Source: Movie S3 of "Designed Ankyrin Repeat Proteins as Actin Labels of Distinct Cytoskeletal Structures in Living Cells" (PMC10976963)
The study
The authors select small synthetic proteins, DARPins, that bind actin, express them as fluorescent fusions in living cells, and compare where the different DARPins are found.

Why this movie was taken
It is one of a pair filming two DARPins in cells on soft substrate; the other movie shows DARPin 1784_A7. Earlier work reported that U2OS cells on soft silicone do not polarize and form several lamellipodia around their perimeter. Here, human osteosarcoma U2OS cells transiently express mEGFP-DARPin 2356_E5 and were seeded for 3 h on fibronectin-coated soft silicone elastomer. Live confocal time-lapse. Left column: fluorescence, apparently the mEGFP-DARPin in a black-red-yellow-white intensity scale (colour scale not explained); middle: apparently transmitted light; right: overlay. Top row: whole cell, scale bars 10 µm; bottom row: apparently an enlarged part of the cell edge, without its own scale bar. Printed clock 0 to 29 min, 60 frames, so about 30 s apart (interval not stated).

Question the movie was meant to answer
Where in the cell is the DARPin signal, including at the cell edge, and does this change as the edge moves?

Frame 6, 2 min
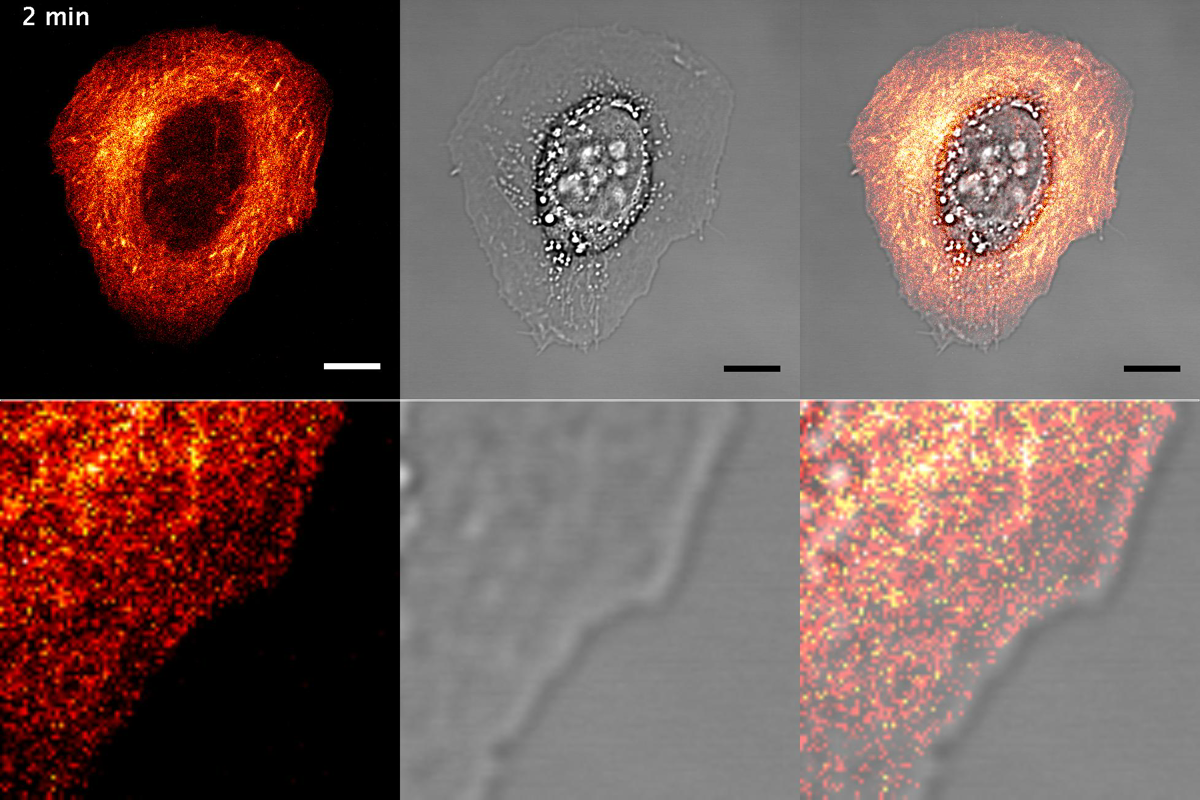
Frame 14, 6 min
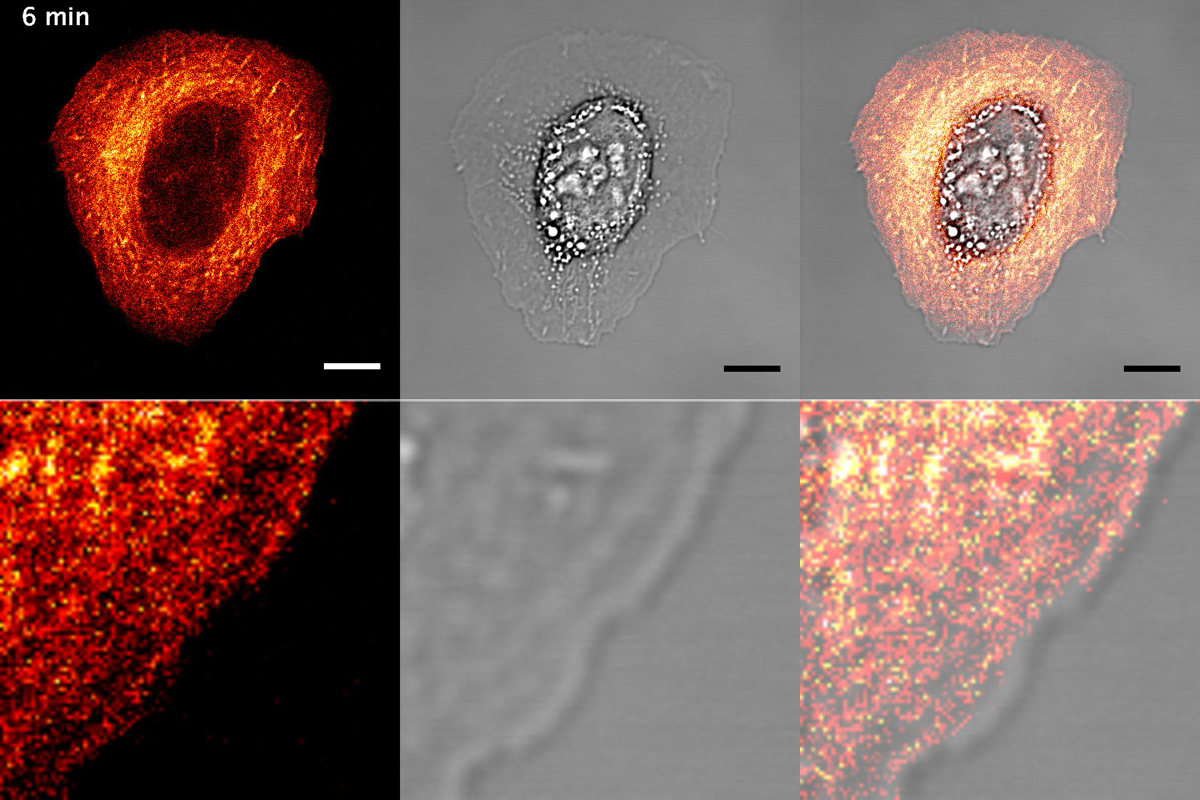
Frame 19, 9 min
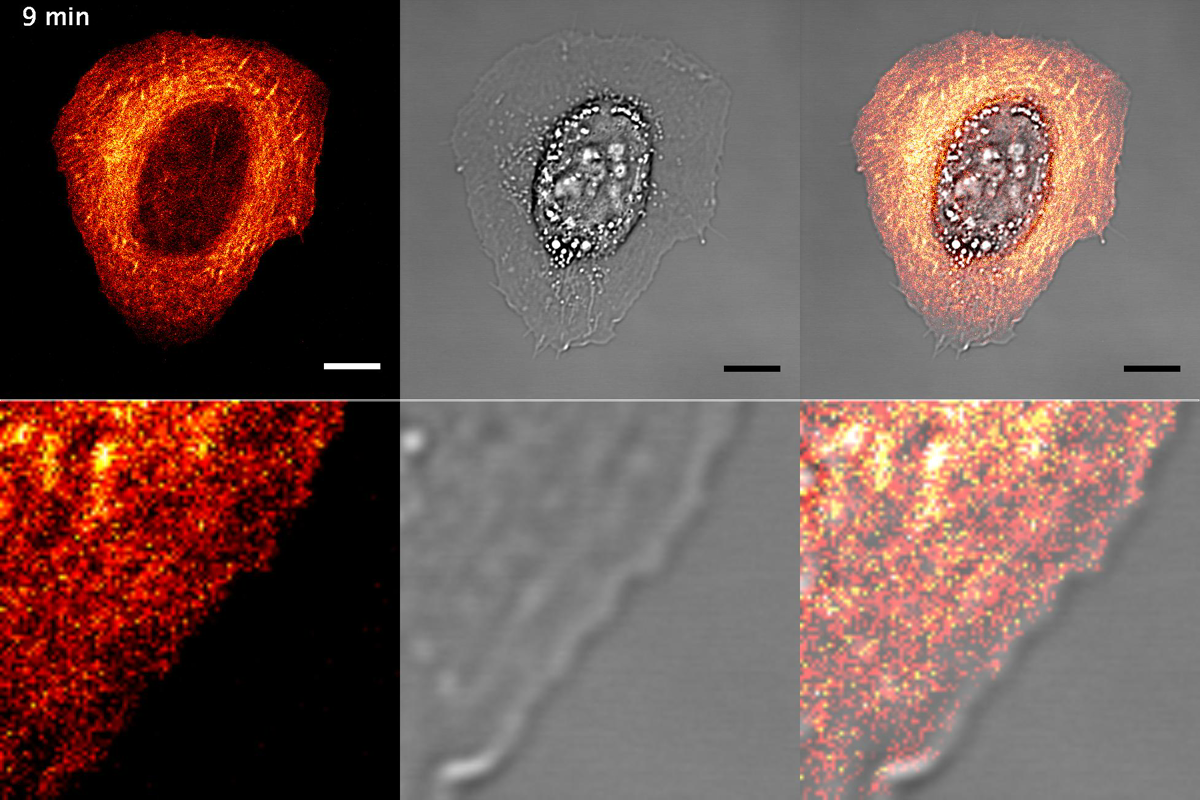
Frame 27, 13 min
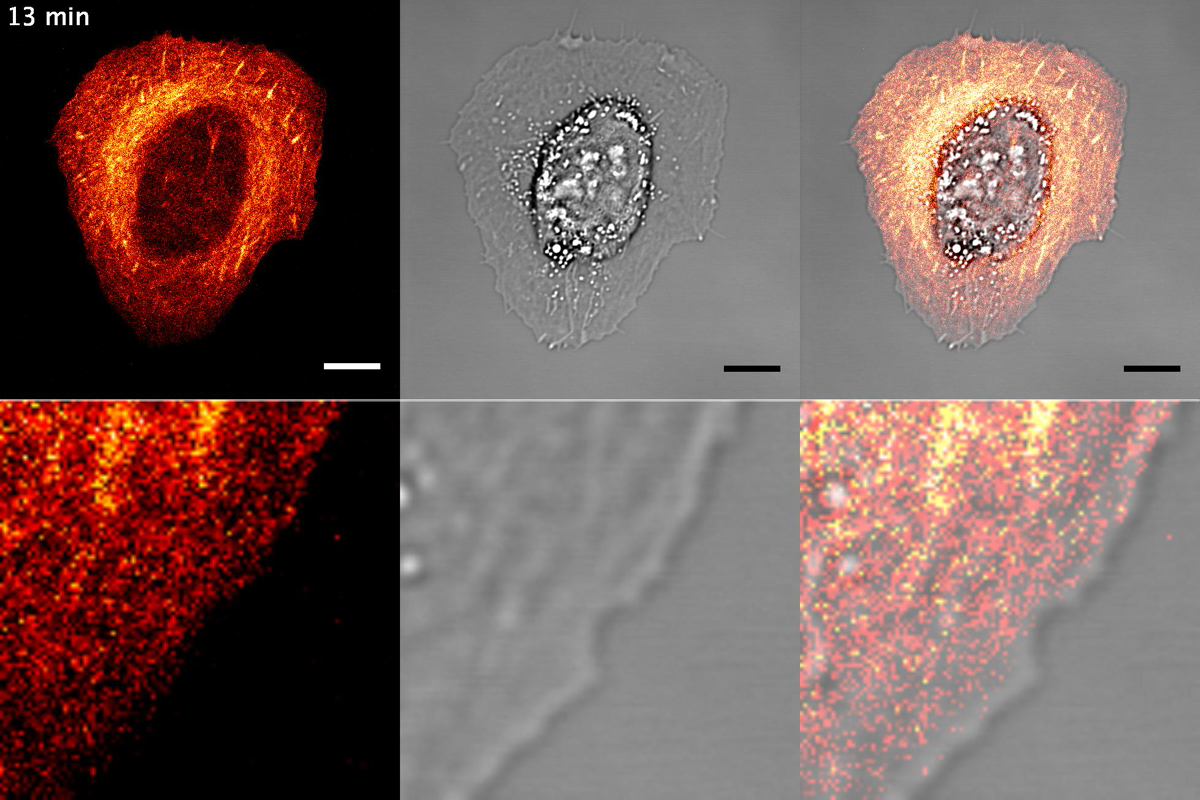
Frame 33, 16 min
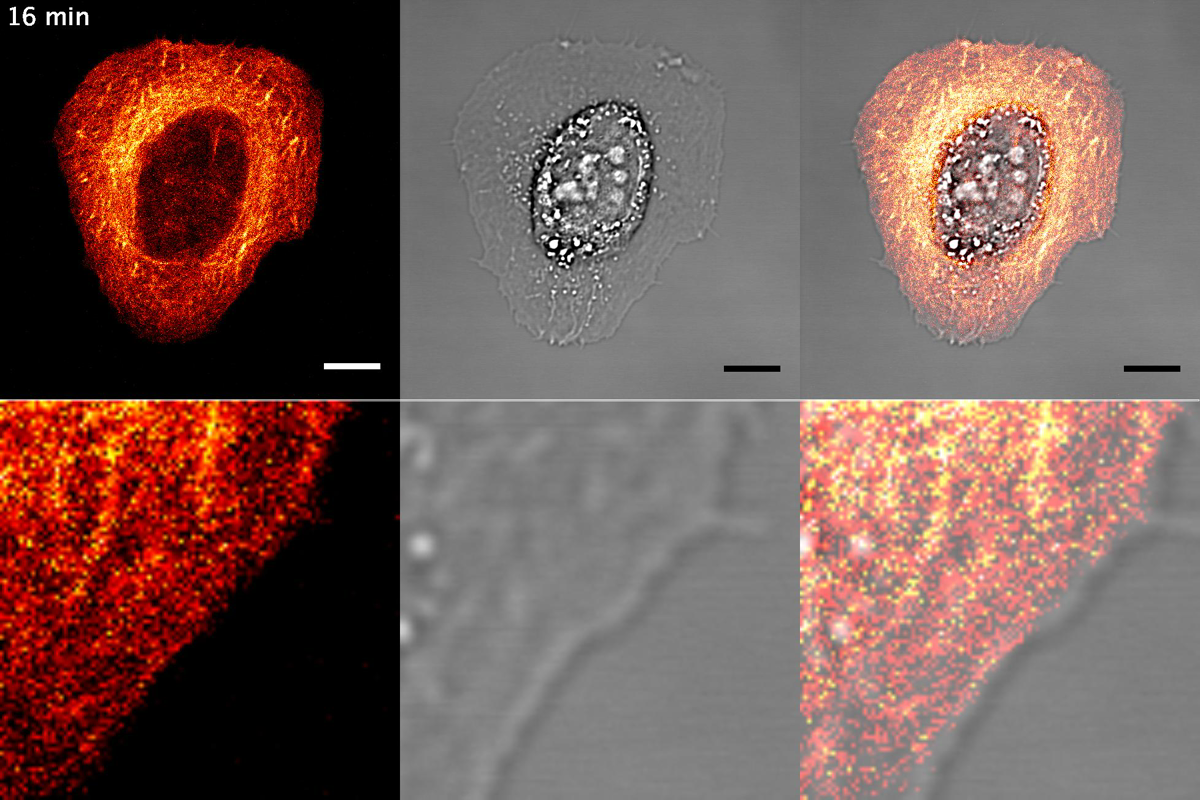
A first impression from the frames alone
DARPin 2356_E5 signal at the margin depends on what the edge has just done, as if the probe senses filament age or compaction. Frames: lobes that have just advanced (6, 13, 20, 26 min) have a probe-poor outer strip, while still or withdrawing stretches bring signal up to the margin or show a faint rim (about 18, 20, 21, 23 min). At 20 and 23 min two neighbouring segments behave oppositely at the same moment, which focus or bleaching cannot easily produce. The measurements in my summary ordered the outer strip as advanced < still < retracted. Knowledge from the study: 1784_A7 marks thin edges strongly, and 2356_E5 reaches lamellipodia when actin is arrested. Inference: slow loading onto short-lived filaments would make this probe a live readout of local actin residence time, beyond simply avoiding lamellipodia. Thicker cytoplasm at withdrawing edges could add to the effect.

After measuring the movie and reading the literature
Slow actin probe lags behind freshly advanced edges
In one filmed cell, a slow-binding actin label is scarce where the cell edge has just pushed out and fills that strip in over minutes, while a fast-binding label in another single cell is already near its full level there; why is not settled.

Tests missing first: there is no actin or volume reference in the same cell and only one E5 cell, so the cause is untested.

Cells push their margin out and pull it back by building and withdrawing thin actin sheets. The source paper shows that the slowly exchanging DARPin 2356_E5 is missing from lamellipodia and explains this by slow binding combined with actin flow. The first reader saw that in Movie S3 the gap depends on what the edge has just done.

In this one cell it does. With the edge traced in transmitted light, the outer 0.4 µm carries 0.25 of the inner signal when advancing, 0.59 when still, 0.72 when retracting. In 28 of 29 frames with opposite neighbours the advancing one was dimmer. The rest of the perimeter orders the same way, and all 48 sectors are negative. 

Time since arrival matters: signal climbs from 0.28 in the first frame after coverage to 0.61 in the fourth and roughly 0.8 after about five minutes, with little dependence on distance from the edge in the first frames. With the edge now nearly still, recently covered territory has 0.42 against 0.85 for territory covered at least ten frames ago, or 0.75 if territory present from the start is counted.

The control is one cell with fast 1784_A7 (Movie S2). It is near full level in newly covered territory. But it is not flat: its outer ratio falls from 4.12 at still edges to 3.27 at advancing ones, at 10 of 10 positions. The sign is the same as for E5 and the size smaller, about 20% against 58%. So part of the E5 effect may be thinner or sparser new edge.

Other evidence against my reading: filling takes about 90 s (48-178 s), longer than the 19.5 s FRAP value. The lag asymmetry in the zoom reverses elsewhere on the perimeter. Vacated pixels keep some signal, so a small channel offset or blur is possible. The retraction excess at equal age is not consistent. Display scaling is unknown, and S2's scale was estimated by eye.

Slow loading remains the likeliest main cause, at about even odds. The nearest paper is the source itself, whose drug arrest is the same idea; Affimer 6 excluded from ruffles is similar (PMC5920084). What is left as new is the link to natural edge motion and a fill-in time, in one cell: a new case of a known kind. The deciding test is E5 with a fast actin probe and a volume marker in the same cell, imaged every 2-5 s.

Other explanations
Thickness, actin density or network maturation: young strips may be thinner or sparser. For: A7 also drops about 20% at advancing edges; E5 fills more slowly than FRAP predicts. Against: the A7 drop is much smaller, and A7 profiles peak at 4.2-4.3 in all five velocity classes; but different cell and probe. About 30%; not excluded.
Channels taken at different times. For: the fluorescence edge fits best about half a frame earlier; vacated pixels keep 2.83 of 5.25 against 0.45 in never-covered pixels, which an offset or blur could give. The zoom asymmetry (slope 0.80 advance, 0.32 retraction) is not general: the rest of the perimeter gives 0.23 and 0.49, so I no longer use it. Against: A7 slopes 0.08-0.10 (its half-inner-signal threshold is insensitive because its edge is about 4x brighter, but the profiles also shift only about 0.1 µm against about 0.4 for E5), and ages 2-8 remain low with the edge now nearly still. About 5% as main cause; may lower the first age point and alter retracting edges.
Conformation or competition: precedent PMC7688639; JLY relocalization within seconds argues against it alone. About 15%.
Focus, bleaching or display: 28 of 29 opposite-neighbour frames and rising reference argue strongly against.
Steady retrograde convection alone: expects a standing gap; still edges have 0.05 µm. It may act during advance; flow was not measured.

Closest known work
PMC10976963 (source, opened): nearest. Same probe, same mechanism and drug-arrest relocalization; what is left is the dependence on natural edge motion and the fill-in time, in one cell.
PMC5920084 (opened): eGFP-Affimer 6 (FRAP half-time 14.7 s) excluded from dynamic ruffles, prefers stable actin; no fill-in curve in the passages read.
PMC7688639 (opened): actin-binding domain mutants biased to front or rear by filament conformation.
PMC5730206 (opened): IQGAP1 at retracting rather than protruding edges; endogenous protein, no exchange argument in the passages read.
A topic search for the convection mechanism of actin probes did not return a dedicated paper; the source's refs 19 and 21 were not read, and could contain this result.

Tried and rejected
Channel offset as main cause (matched-velocity test and A7), though a small offset stays possible. Bleaching, focus, saturation. Fixed depletion zone set by distance. Position effect (10 of 10 and 48 of 48). Dropped on re-check: slope asymmetry as an argument, reversed outside the zoom; a firm retraction excess at matched age, inconsistent between; the claim that A7 shows no advancing-edge deficit (it shows a smaller one). First S2 run failed (scale bar not detected); redone with 32.5 px/µm estimated by eye. Searches for velocity-resolved probe papers found none.

